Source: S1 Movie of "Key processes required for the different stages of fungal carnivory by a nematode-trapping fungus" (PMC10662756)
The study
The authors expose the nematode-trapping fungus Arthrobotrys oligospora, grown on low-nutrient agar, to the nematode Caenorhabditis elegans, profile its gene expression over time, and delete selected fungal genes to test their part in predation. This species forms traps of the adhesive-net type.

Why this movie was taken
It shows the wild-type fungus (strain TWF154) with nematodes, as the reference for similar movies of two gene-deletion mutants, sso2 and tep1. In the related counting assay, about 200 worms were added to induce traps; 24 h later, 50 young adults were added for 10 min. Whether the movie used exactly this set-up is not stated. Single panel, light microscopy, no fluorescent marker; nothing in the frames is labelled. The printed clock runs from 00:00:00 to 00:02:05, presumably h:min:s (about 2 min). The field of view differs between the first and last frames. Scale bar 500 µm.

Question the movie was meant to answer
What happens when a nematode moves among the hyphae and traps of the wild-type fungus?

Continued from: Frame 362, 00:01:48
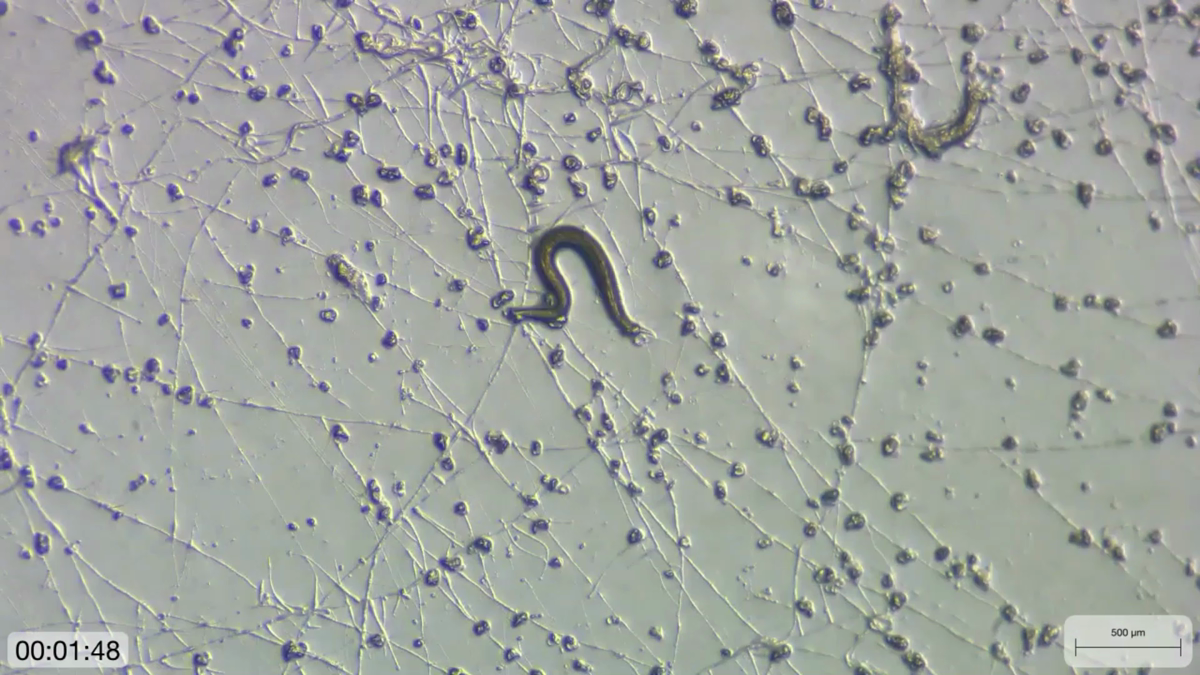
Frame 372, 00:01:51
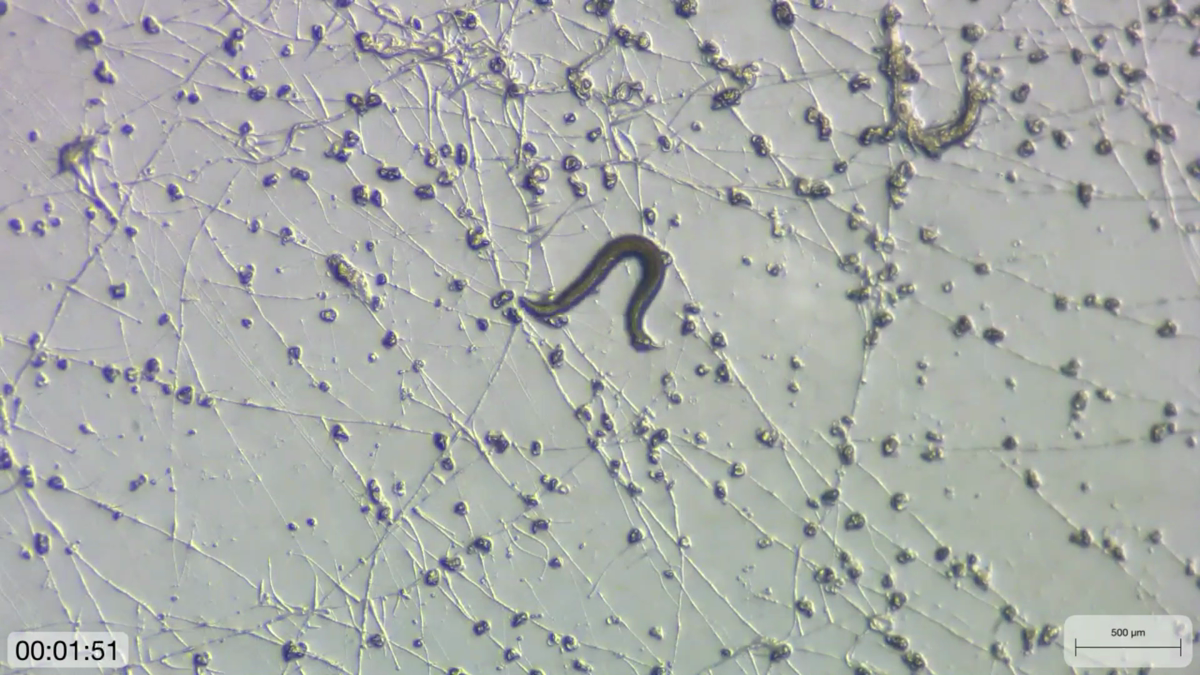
The worm bends its head and neck hard around the front traps without leaving them. At 01:50 the neck arches away from most of the cluster, baring two of its loops, but it still covers the loop nearest the head; by 01:51 it lies across the whole cluster again. The bared loops have not moved, so they do not grip the neck now, whereas the covered one may.

The head tip swings to one side, out of reach of the neighbouring traps it pointed at two seconds earlier, then about 0.15 mm or more back toward them. The tip is therefore free, and the hold probably lies on the neck, about 0.1-0.15 mm behind it. Such a small attachment would act as a pivot; partial slipping is also possible, but the worm has not escaped.

The arch's crest moves about 0.3 mm toward the tail, as in a forward crawling wave, and presses the trap that carries the probable larva, too briefly to call a third hold. The tail and its trap also shift by some 0.05-0.1 mm away from the head, so that hold flexes or its trap is being pulled.

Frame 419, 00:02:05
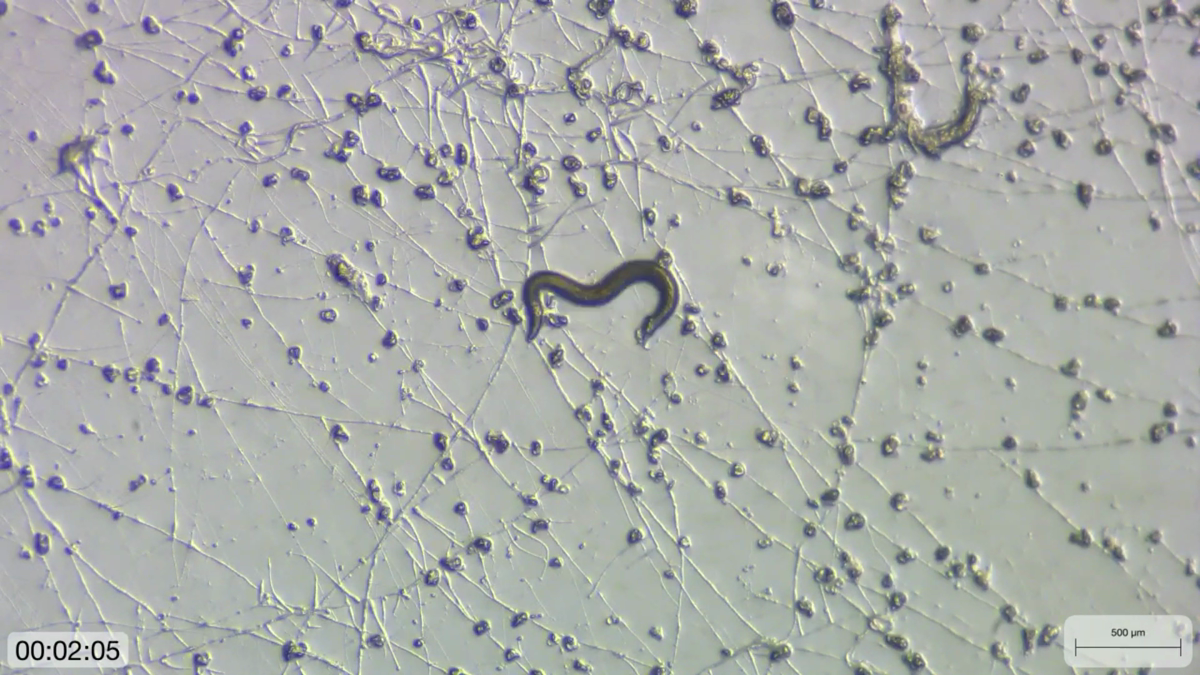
The worm's body-wall muscles still cycle strongly, but the wild-type network continues to deny it any progress. From 01:56 to 02:00 the tall arch passes from the head side toward the tail, about 0.4 mm, while a new bend forms behind the head, and by 02:01-02:02 that bend has become the next tall arch near the head. This head-to-tail order, followed second by second, fits repeated forward crawling waves that are going nowhere.

The tail stays within about 0.1 mm of its trap, now over 50 seconds after contact. Its earlier shift reverses, so the hold probably flexes rather than loosening.

At 02:05 the head tip swings about 0.15 mm to the side of the front traps, but the neck behind it still lies against the cluster. The worm took almost the same posture at 01:50 and stayed held, so this is more likely a free tip pivoting on a neck attachment than an escape; the clip ends before that can be confirmed. The trap carrying the probable larva is touched by the crest and again fails to hold the adult. By the end of the clip, wild-type traps have restrained a vigorous adult for nearly two minutes without paralysing it; penetration and digestion remain unseen.

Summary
*A. oligospora* makes hunting structures in advance. At 00:00 its hyphae already carry hundreds of adhesive nets, and the older worms among them, which never visibly move, are probably earlier prey. A pick delivers a fresh adult by 00:04-00:05. It crawls at about 0.2 mm/s past or over several traps until 00:09-00:10, when its front end stops across a compact trap cluster. From then on the neck stays at that cluster while the head tip swings freely beyond it. By 01:04 the body sweeps widely around this pivot, which fits glue better than a blocked path. At about 01:13 the tail meets a second trap and stays on it to the end; that trap is dragged and twisted with the tail, while the front cluster does not visibly shift. Held at both ends, the worm mostly sends bends from head to tail, a forward crawl going nowhere. A probable young larva wriggles at another trap from 00:18, gets loose by 00:40, and from 00:49 stays on the trap above the adult's midbody. Piercing and digestion are not seen.

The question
A nematode moving among wild-type traps is stopped about five seconds after release and kept in place for nearly two minutes despite strong struggling. The movie answers this clearly for restraint, but only partly for mechanism. Free crawling at 00:05-00:09, arrest at 00:10-00:11, pivoting at 00:51-01:02 and tethering at both ends from 01:13 are the main evidence. At 02:05 the head tip swings wide, but the neck is still at its traps, as at 01:50. Glue is not visible, so adhesion is inferred from the motion. Other work supports it: wild-type *C. elegans* were caught at once with none escaping in 10 min, and TEP1 matters for trap adhesiveness (PMC12237271). The companion mutant movies differ: the *sso2* worm barely moves for about half a minute, then crawls at 0.2-0.3 mm/s until the end, and the *tep1* worm crawls among traps for about a minute and a half before stopping for the last 40 s or so. With one worm per strain this shows no capture rate.

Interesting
1. Whether a contact holds probably depends on the prey and the contact. Traps brushed by the adult at 00:05-00:07, 00:53-01:00 and 01:51 gave no lasting hold, yet one trap held its tail, and the trap it brushed repeatedly apparently kept a larva. The failures are fairly clear, the cause is not. Test: press single traps of known age onto washed larvae and adults for set times and measure pull-off force.

2. Capture does not paralyse quickly. Bends continue about 115 seconds after arrest, so early restraint is probably mechanical. In other work trapped worms struggled for about 20 minutes and then became quiescent through sleep-promoting neurons, while pharyngeal pumping fell within 5 minutes (PMC12205622). Test: film for half an hour, scoring bends and pumping in worms lacking those neurons.

3. The holds act as flexible pivots. The head is drawn back onto its traps at 01:13-01:18 without being lost, and the tail trap moves about 0.05 mm with the tail and returns. Stretchy glue or a small attachment could absorb struggles. Confidence is moderate. Test: image labelled adhesive at high magnification during pulling.

